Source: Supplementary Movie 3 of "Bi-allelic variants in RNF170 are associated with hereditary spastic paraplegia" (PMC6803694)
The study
The authors study the gene RNF170, which encodes a ubiquitin E3 ligase, in families with hereditary spastic paraplegia, a disorder affecting the long motor axons. They use patient fibroblasts, a neuronal cell line and zebrafish, and ask in fish what the zebrafish orthologue, rnf170, does during development.

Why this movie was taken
It is one of a set of touch-response (touch-evoked motility) tests at 48 hours post fertilisation (hpf). The embryos are wild-type strain (AB × Tup LF), injected at the 1–2 cell stage with E4MO, a splice-blocking antisense morpholino against the intron 3–exon 4 site of rnf170, meant to reduce normal rnf170 mRNA. Companion movies show embryos given a control morpholino or a second splice morpholino (E3MO). Several live embryos lie in one field and are gently prodded with a blunt implement. There is one panel, with no fluorescent marker; the image shows the embryos' natural appearance. No clock or scale bar is visible in the frames checked, and the frame interval is not stated.

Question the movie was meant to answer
How do embryos injected with E4MO respond when they are touched?

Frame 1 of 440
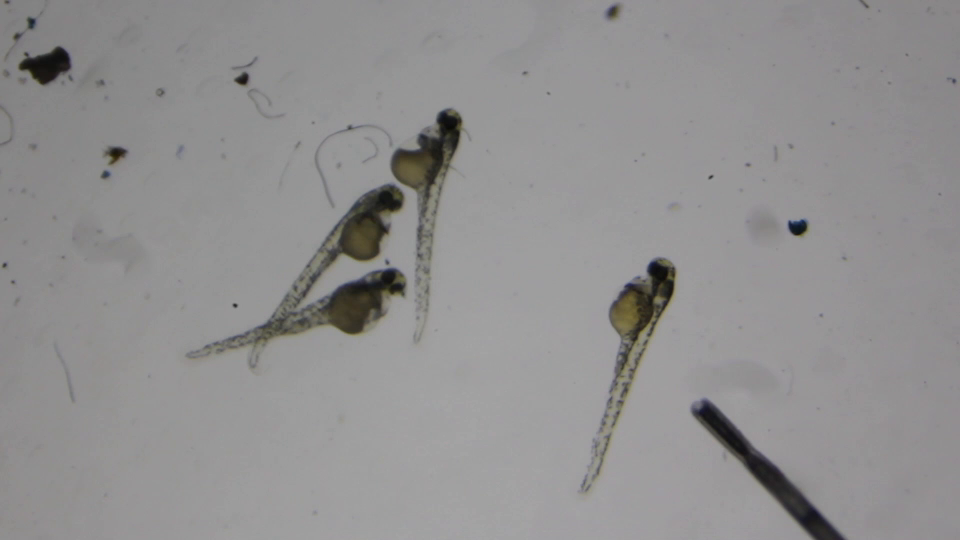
These four zebrafish embryos, about two days old, carry a complete touch-escape circuit in simple form, and the experiment asks whether it still works when rnf170 splicing is blocked by E4MO. In wild-type fish of this age, touch excites trigeminal neurons in the head or Rohon-Beard neurons in the trunk and tail. These drive hindbrain reticulospinal cells, including the Mauthner neurons, and spinal interneurons. Motor axons then fire the segmented trunk muscle, producing a fast body bend and a burst of swimming that carries the fish away. A weak response could therefore come from the sensory neurons, central wiring, motor axons, synapses or muscle, or from general ill health; the movie alone cannot separate these.

For now the embryos are at rest, out of their chorions, and the probe has not reached the nearest, isolated fish; a single frame cannot show whether any are twitching. Their dark eyes and the melanophores along trunk and tail fit the stated 48 hpf, and the trunks are fairly straight, so no gross axial deformity would obviously prevent swimming. Their yolks, however, look rounder and bulkier than in the companion control-morpholino fish, and the clear space between head and yolk is roomier in some. Mild pericardial swelling, developmental delay or general morpholino toxicity is therefore possible.

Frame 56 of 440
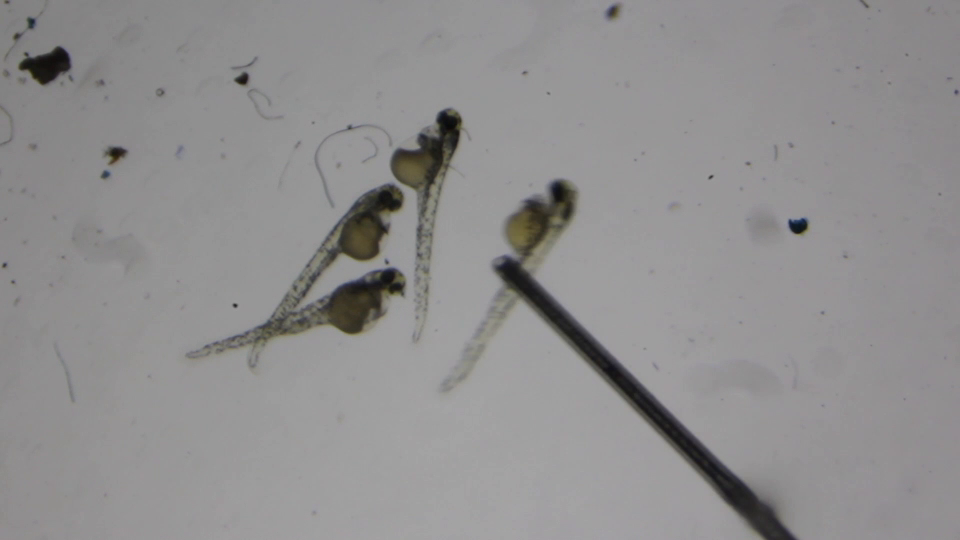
The isolated morphant is being touched on the trunk just behind the yolk, in Rohon-Beard territory, yet no escape swim follows. The probe pushes the fish toward its neighbours, and the fish shifts with it, stopping where the probe stops. Through further contacts along the trunk it stays within reach, with only a slight bend where the probe presses, so this displacement is best read as passive. Touch-evoked swimming normally appears at about 27 hpf (PMC8492062). In the companion control-morpholino movie a fish may sit through several contacts, but once it responds it bolts out of view within a few frames; nothing like that happens here.

A brief twitch could be missed, but a sustained swim would have left the fish elsewhere. Repeated contact without escape suggests failure in sensing, central drive, motor output or muscle, or poor general health, although one fish alone proves little. The three untouched embryos stay still, which is uninformative because resting fish at this stage are often quiet.

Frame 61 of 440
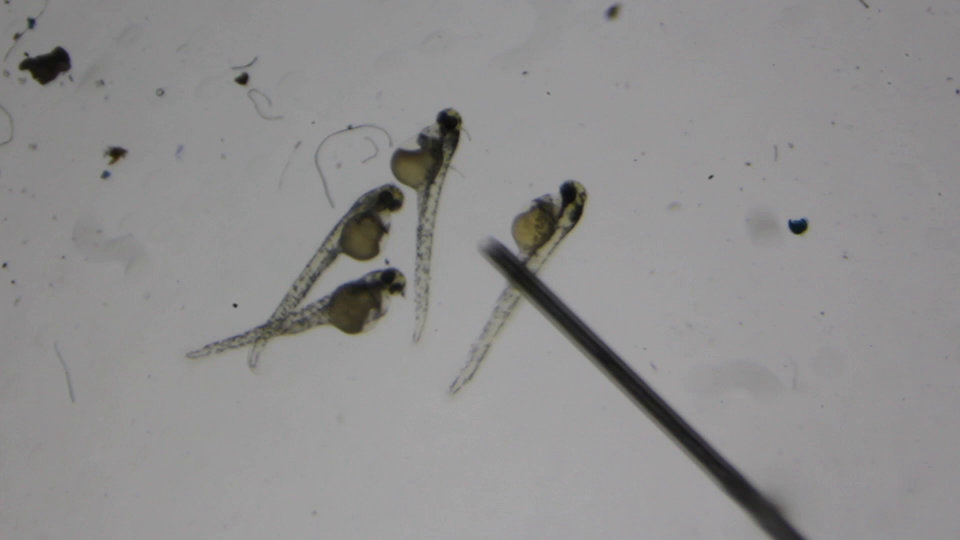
The touched morphant remains motionless under continued contact, so its escape circuit still produces no visible motor output. The small shift in position is complete by the first frame after the previous one, together with a slight advance of the probe. The fish then holds its place with a straight trunk and tail while the probe lies across it just behind the yolk. An active response would bend the trunk and then sweep the tail from side to side; here head, yolk and tail move together as one body, which fits a passive nudge.

Because every frame in this interval was examined, a swim burst is unlikely to have been missed, though a single very fast twitch could still fall within one exposure. Prolonged contact adds less than a fresh tap would, since Rohon-Beard responses may adapt to steady pressure. The silence therefore extends the earlier failure without showing whether sensation, central drive, motor axons or muscle is responsible.

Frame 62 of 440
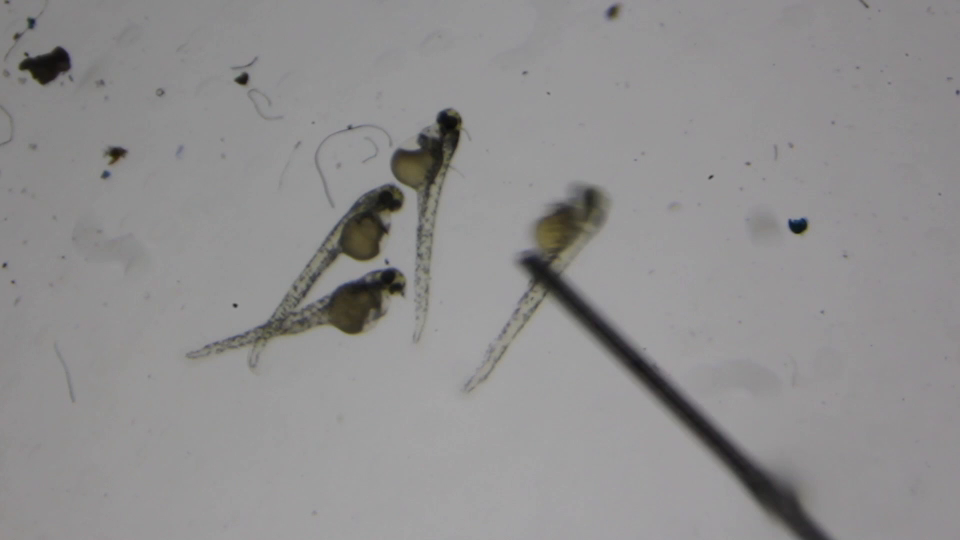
The touched morphant moves abruptly, but this is not clearly an escape. As the probe draws back across the trunk, the fish shifts the same way, away from its neighbours. Its head and yolk travel somewhat farther than its tail and are smeared by motion within the exposure, while the tail stays fairly sharp and the visible trunk nearly straight. A stiff body dragged by contact close behind the yolk, pivoting slightly, would probably move like this.

An active response remains possible: the blurred head could hide the start of a weak twitch driven by some remaining sensory-to-motor activity. In wild-type fish at this age, however, a touch-evoked turn begins with one-sided trunk contraction that bends the body strongly, and no such bend is visible here. If the fish keeps moving after the probe stops or leaves, its muscle must be contributing; if it stops too, passive drag is favoured. The three other embryos do not move.

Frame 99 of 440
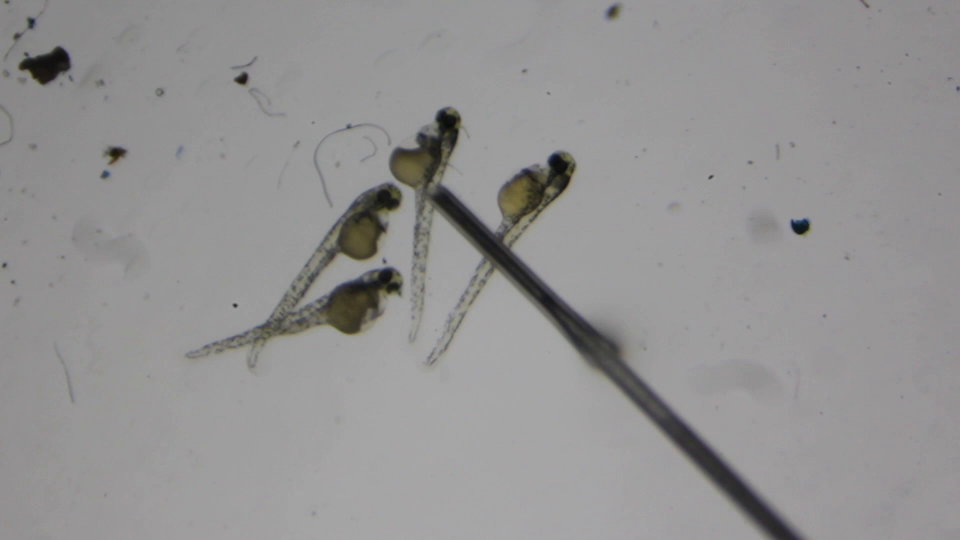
The first morphant again fails to swim away when touched afresh. After the jolt in the previous note it settles straight and stays still while the probe eases off, which favours passive drag for that movement. On renewed contact behind the yolk, head, yolk and tail blur in two short steps, and the fish ends about a fifth of a body length farther on in the direction of the push. Through both steps the tip stays against the trunk, and the fish is sharp and straight whenever the probe pauses. When the probe then lifts clear, the fish stays exactly where it was left. A muscle-driven swim should carry on after contact ends, so passive pushing is the better reading, although a very small twitch could be hidden in the blur.

The probe then crosses this fish and reaches a second morphant's trunk behind the yolk. That fish's tail shifts only slightly, and no escape has appeared yet; contact is too recent to call it unresponsive.

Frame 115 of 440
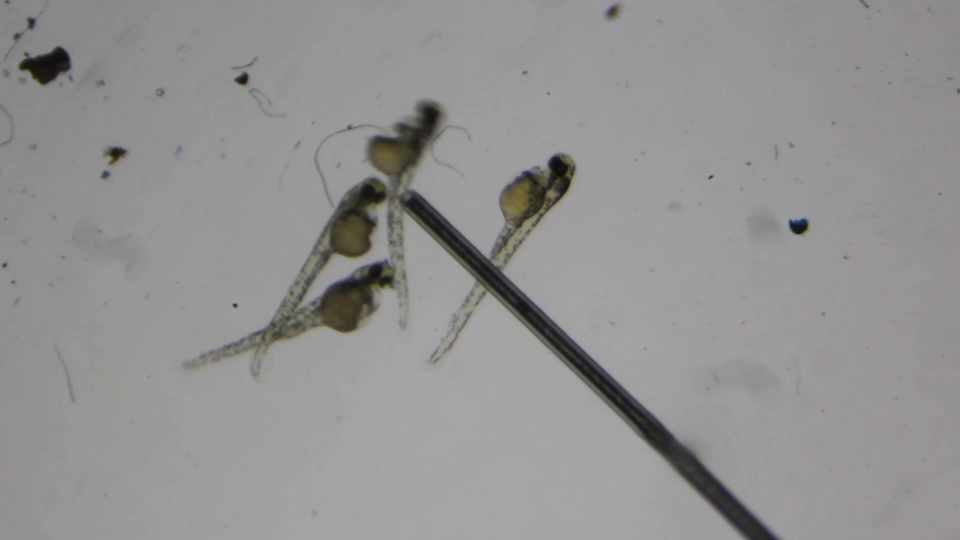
The second morphant also fails to escape when first touched. It holds its place, trunk straight, while the probe rests against it just behind the yolk, in reach of Rohon-Beard endings. It moves only at the end, when the probe advances: its body shifts in the direction of the push, with the trunk slightly angled near the contact and the head and yolk blurred by motion. The two neighbours shift a little at the same time, so a shove passed on by contact or water flow probably explains much of this.

The stronger blur at the head leaves room for a weak muscle twitch, which would mean that some sensory-to-motor transmission survives; whether the fish keeps moving once the probe stops should help decide. There is no deep body bend or swim burst so far. The first morphant stays almost still under the probe's shaft, consistent with its earlier failures, although steady pressure is a poor stimulus.

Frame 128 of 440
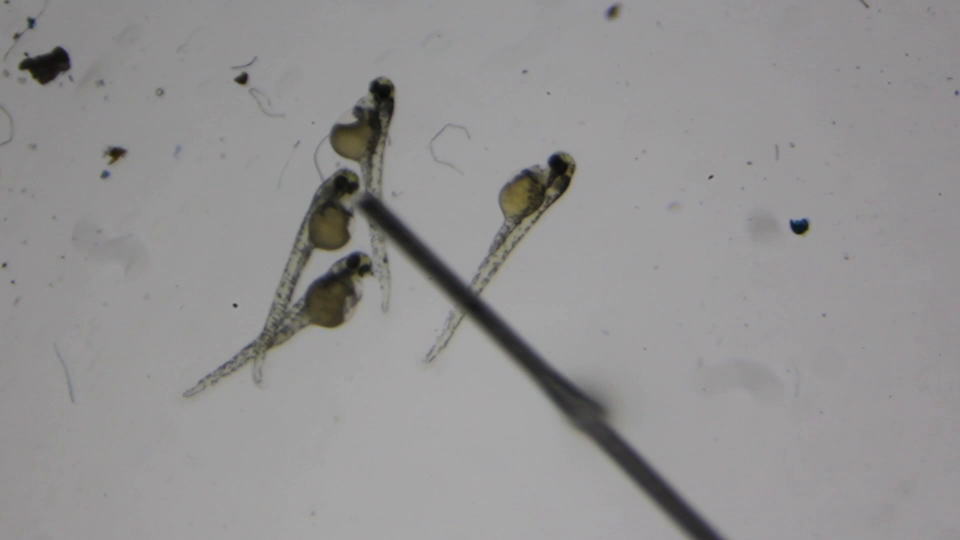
The second morphant does not escape even when touched repeatedly, so the failure is no longer limited to one fish. After the jolt in the previous note it comes to rest with the trunk nearly straight, which favours a passive shove over a twitch. The probe then lifts clear and returns to the trunk behind the yolk at least twice. These renewed taps are better stimuli than steady pressure because Rohon-Beard neurons get a fresh onset each time. The fish is pushed along a fraction of a body length, but stays put whenever the probe withdraws, with no deep bend or tail beating.

Its two neighbours are shifted too, and one swings at the tail, probably through contact or water flow; neither swims off. A very brief twitch could have been missed. Two similar failures suggest impaired sensing, central drive, motor output or muscle, but a general morpholino effect remains possible. The first morphant lies still under the shaft.

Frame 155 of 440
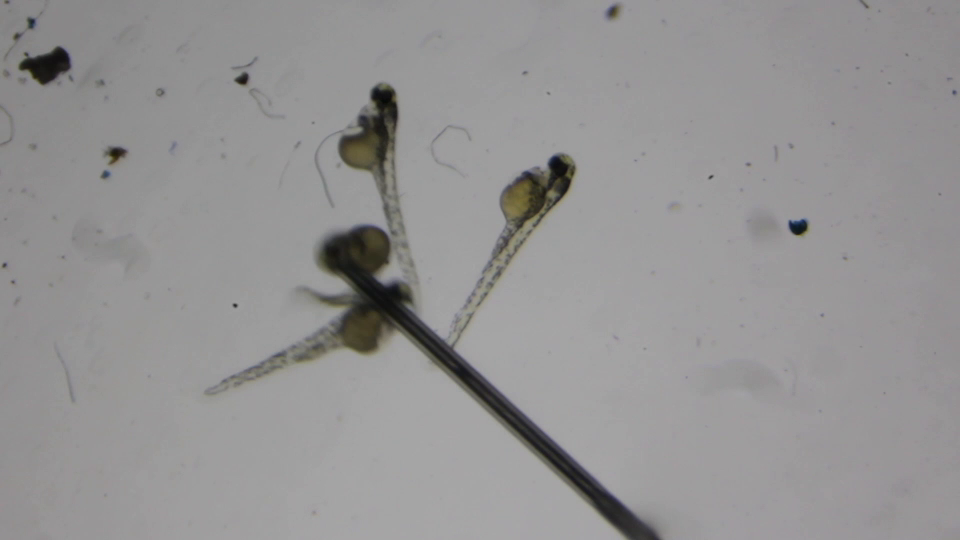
The third morphant, which the probe has now reached, gives the first strong sign that an E4MO-injected fish can contract its trunk muscle after touch. Through several contacts around its head, yolk and anterior trunk it stays straight and in place. Then, within the last few frames, its body folds into a tight U, with head and tail both pointing the same way and blurred by motion. A shove could turn the fish, but would be less likely to curl its free tail back toward its head. One-sided contraction, like the opening C-bend of an escape, is more probable, although the probe covers part of the trunk and may have helped fold it.

If this is active, some sensory-to-motor transmission survives in this fish, so the defect is not complete paralysis in every morphant. Whether alternating tail beats follow will show if the circuit can sustain swimming. Its neighbours shift, probably pushed. The first morphant's head and yolk stay still; its tail bends briefly only where the probe's shaft crosses it and straightens as the shaft slides off, so that bend is probably pressure or distortion by the water surface rather than a twitch.

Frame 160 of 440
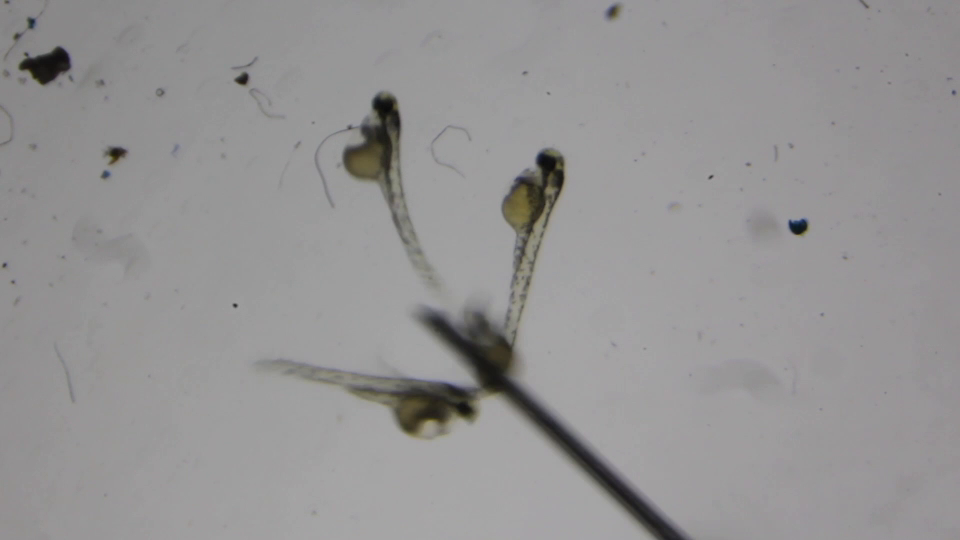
The third morphant keeps moving by its own muscle, which strengthens the earlier reading of its U-shaped fold as active. For the first few frames the probe barely moves, yet the fish's blurred head swings from one side of its yolk to the other, and its tail uncurls and then hooks again. A simple shove would not keep reshaping the body like this, so contraction has probably passed from one side of the trunk to the other, as in swimming. Touch-evoked drive therefore probably reaches trunk muscle in this fish, through at least partly working sensory, spinal and motor connections.

The output carries it less than a body length along the probe, which itself moves in the last two frames and may add a push. The fish is still moving, so escape strength cannot yet be judged. The fish beside it is spun round, then lies straight, probably knocked by the moving body; the other two shift mostly at the tail, which looks passive.

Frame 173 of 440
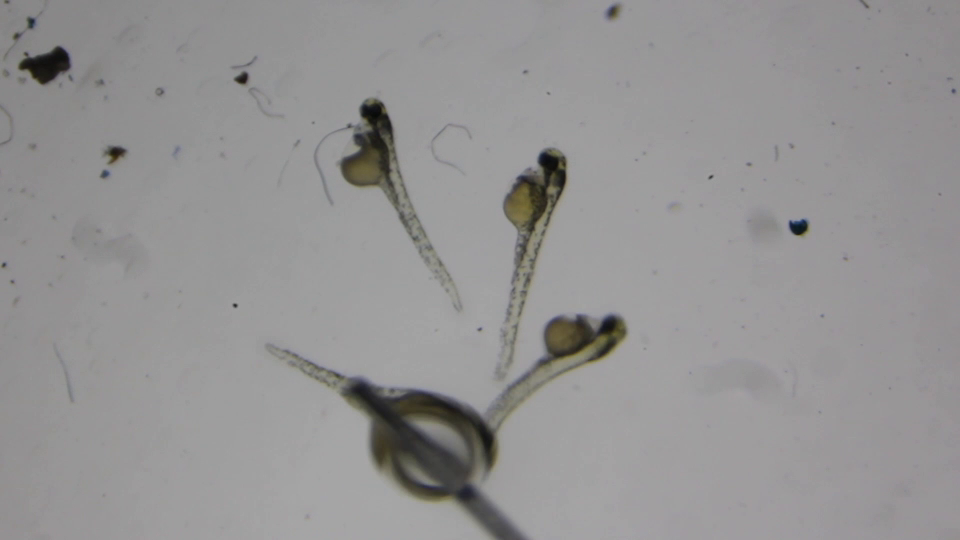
The third morphant keeps moving by its own muscle after its fold, but gains little ground. Its head swings round to face away from the probe and blurs again and again while the yolk hardly moves, as repeated trunk contractions would do. The body then advances head-first in small shifts and ends in a gentle curve about a third of a body length on. The probe is withdrawing in roughly the opposite direction, so a direct push is unlikely, and the first morphant beside it barely moves, which argues against broad water flow. Touch-evoked drive is therefore still probably reaching trunk muscle.

In the companion control-morpholino movie, a fish that bolts is out of view within a few frames, so this response is slow to gain distance. Poorly coordinated or reduced motor drive, or weak muscle, could explain that, as could obstruction. The tail is largely hidden by the probe and by the ring around it, probably a bubble or water meniscus, so neither the number nor the strength of its beats can be judged, and the ring may itself hold or nudge the fish. The other three show no independent swimming.

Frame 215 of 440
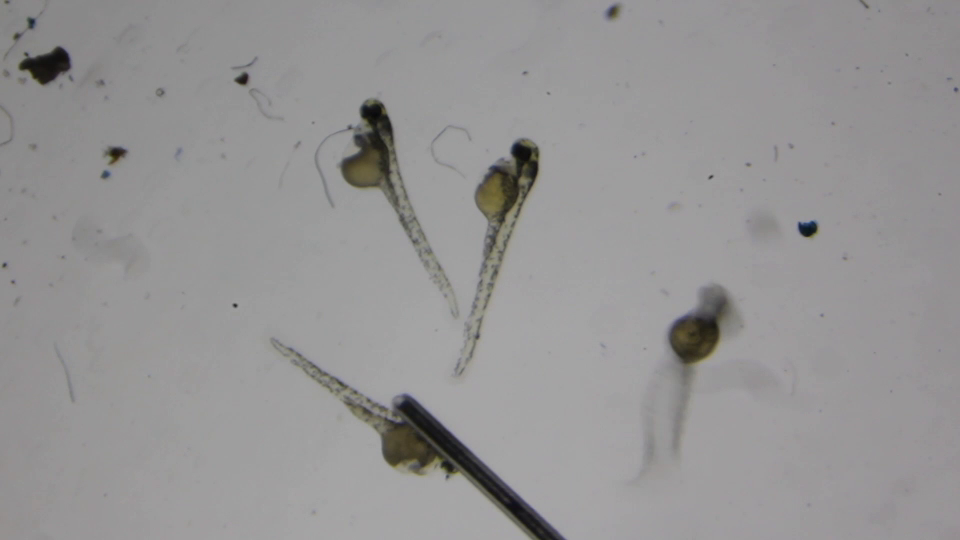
The third morphant now beats its trunk from side to side well away from the probe, so at least one E4MO-injected fish can produce sustained, active swimming. While its yolk stays fairly sharp, its head usually blurs into two lobes and its tail into two pale edges, as expected when left and right trunk muscles alternate several times within one exposure. Spinal rhythm circuits, motor axons and muscle are therefore working here. Partway through, the beating gives way for a few frames to another tight one-sided bend, then to a bend toward the other side, before fast beats resume.

The swimming gives little escape, though: the fish turns through slightly more than a full circle, covering about one and a half to two body lengths of path, yet ends only about half a body length from its start. Uneven drive between the two sides, immature balance or drag from the large yolk could cause looping; it cannot be assigned to rnf170 from one fish.

The first morphant shifts after the swimmer passes against it but does not swim. The fish now under the probe is the fourth, the one knocked round when the third began to move; it is nudged without escaping, so responses differ between fish.

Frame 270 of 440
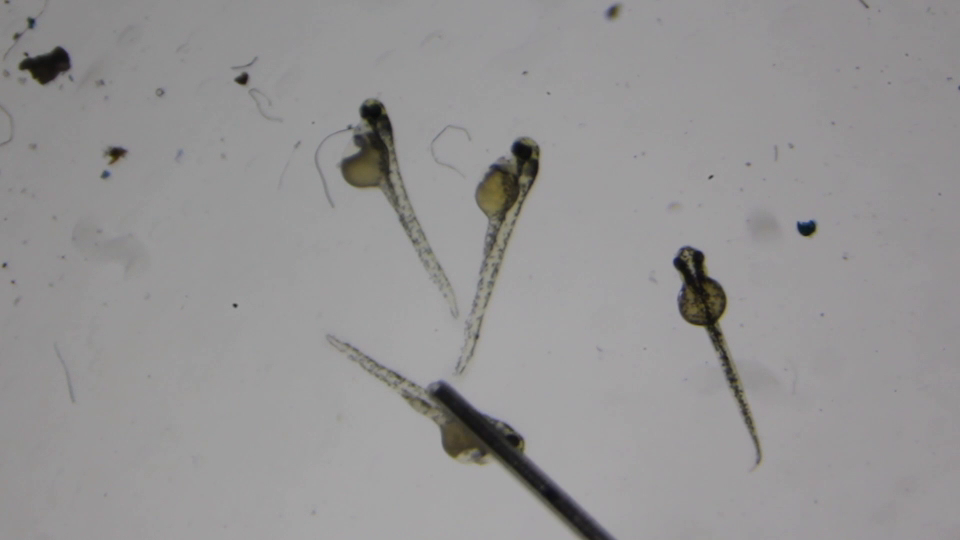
The third morphant's swimming has stopped: within the first few frames of this interval its tail beats end, and it then rests in one place, head and tail sharp, with only a small curl at the tail tip. Swim bouts normally end on their own as the excitatory drive to the spinal rhythm circuit fades, so this stop is not itself evidence of fatigue or a defect. It rests back-up, both eyes visible from above, while the other three lie on or near their sides.

The fourth morphant, under the probe, gives no escape to renewed touch. When the probe lifts clear it stays put with a straight trunk, and when the probe returns at the yolk and anterior trunk, head, yolk and tail shift together with it, which fits passive pushing. A brief twitch could be hidden in the blur. The contrast suggests variable severity between fish, perhaps from uneven knockdown or general health, which the movie cannot separate.

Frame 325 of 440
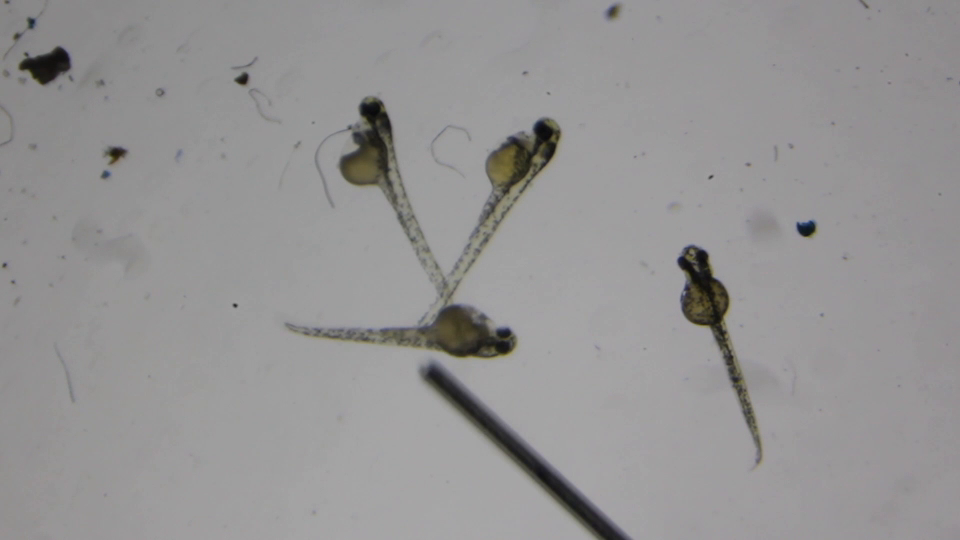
The fourth morphant still does not turn touch into swimming, even after several fresh contacts. It lies straight and still when the probe lifts clear. When the probe returns near the yolk, head and yolk blur along with it, as expected of a body being shoved. The fish then rests with trunk and tail extended, and further contact just behind the yolk pushes it sideways into its neighbours. It is also rolled about its long axis, the yolk turning from one side of the trunk to the other, without visibly righting itself. Balance reflexes are still immature in normal fish at this age, so that adds little.

A brief twitch could be missed, but a lasting swim bout should have carried the fish away. The first morphant, against which it presses, pivots so that its tail crosses the second's, probably passively. The third morphant stays at rest, but is not touched again, so whether it can repeat its swim is untested.

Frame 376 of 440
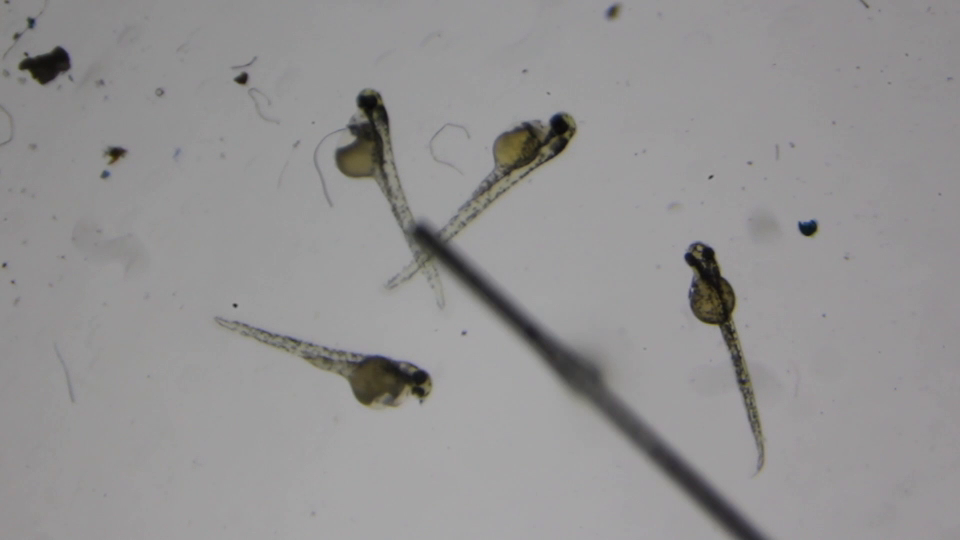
The fourth morphant again meets touch with no visible swimming. Contact first pushes it against its neighbours' tails. When the probe lies across its yolk and anterior trunk, then lifts clear and returns, the fish stays in nearly the same place with its trunk almost straight. It is finally carried about a third of a body length sideways, away from the neighbours, its tail trailing behind the drag, and rolled so that its yolk faces the other side. A swim driven by alternating trunk contractions should carry a fish head-first, so this broadside shift is probably drag from the probe. A brief twitch could be missed, and the failing step remains unidentified.

The probe has now reached the crossed tails of the first and second morphants. Tail skin is within Rohon-Beard territory, but contact is uncertain because the tip is slightly out of focus, and neither fish has swum. The third morphant, untouched, stays at rest apart from slight drift.

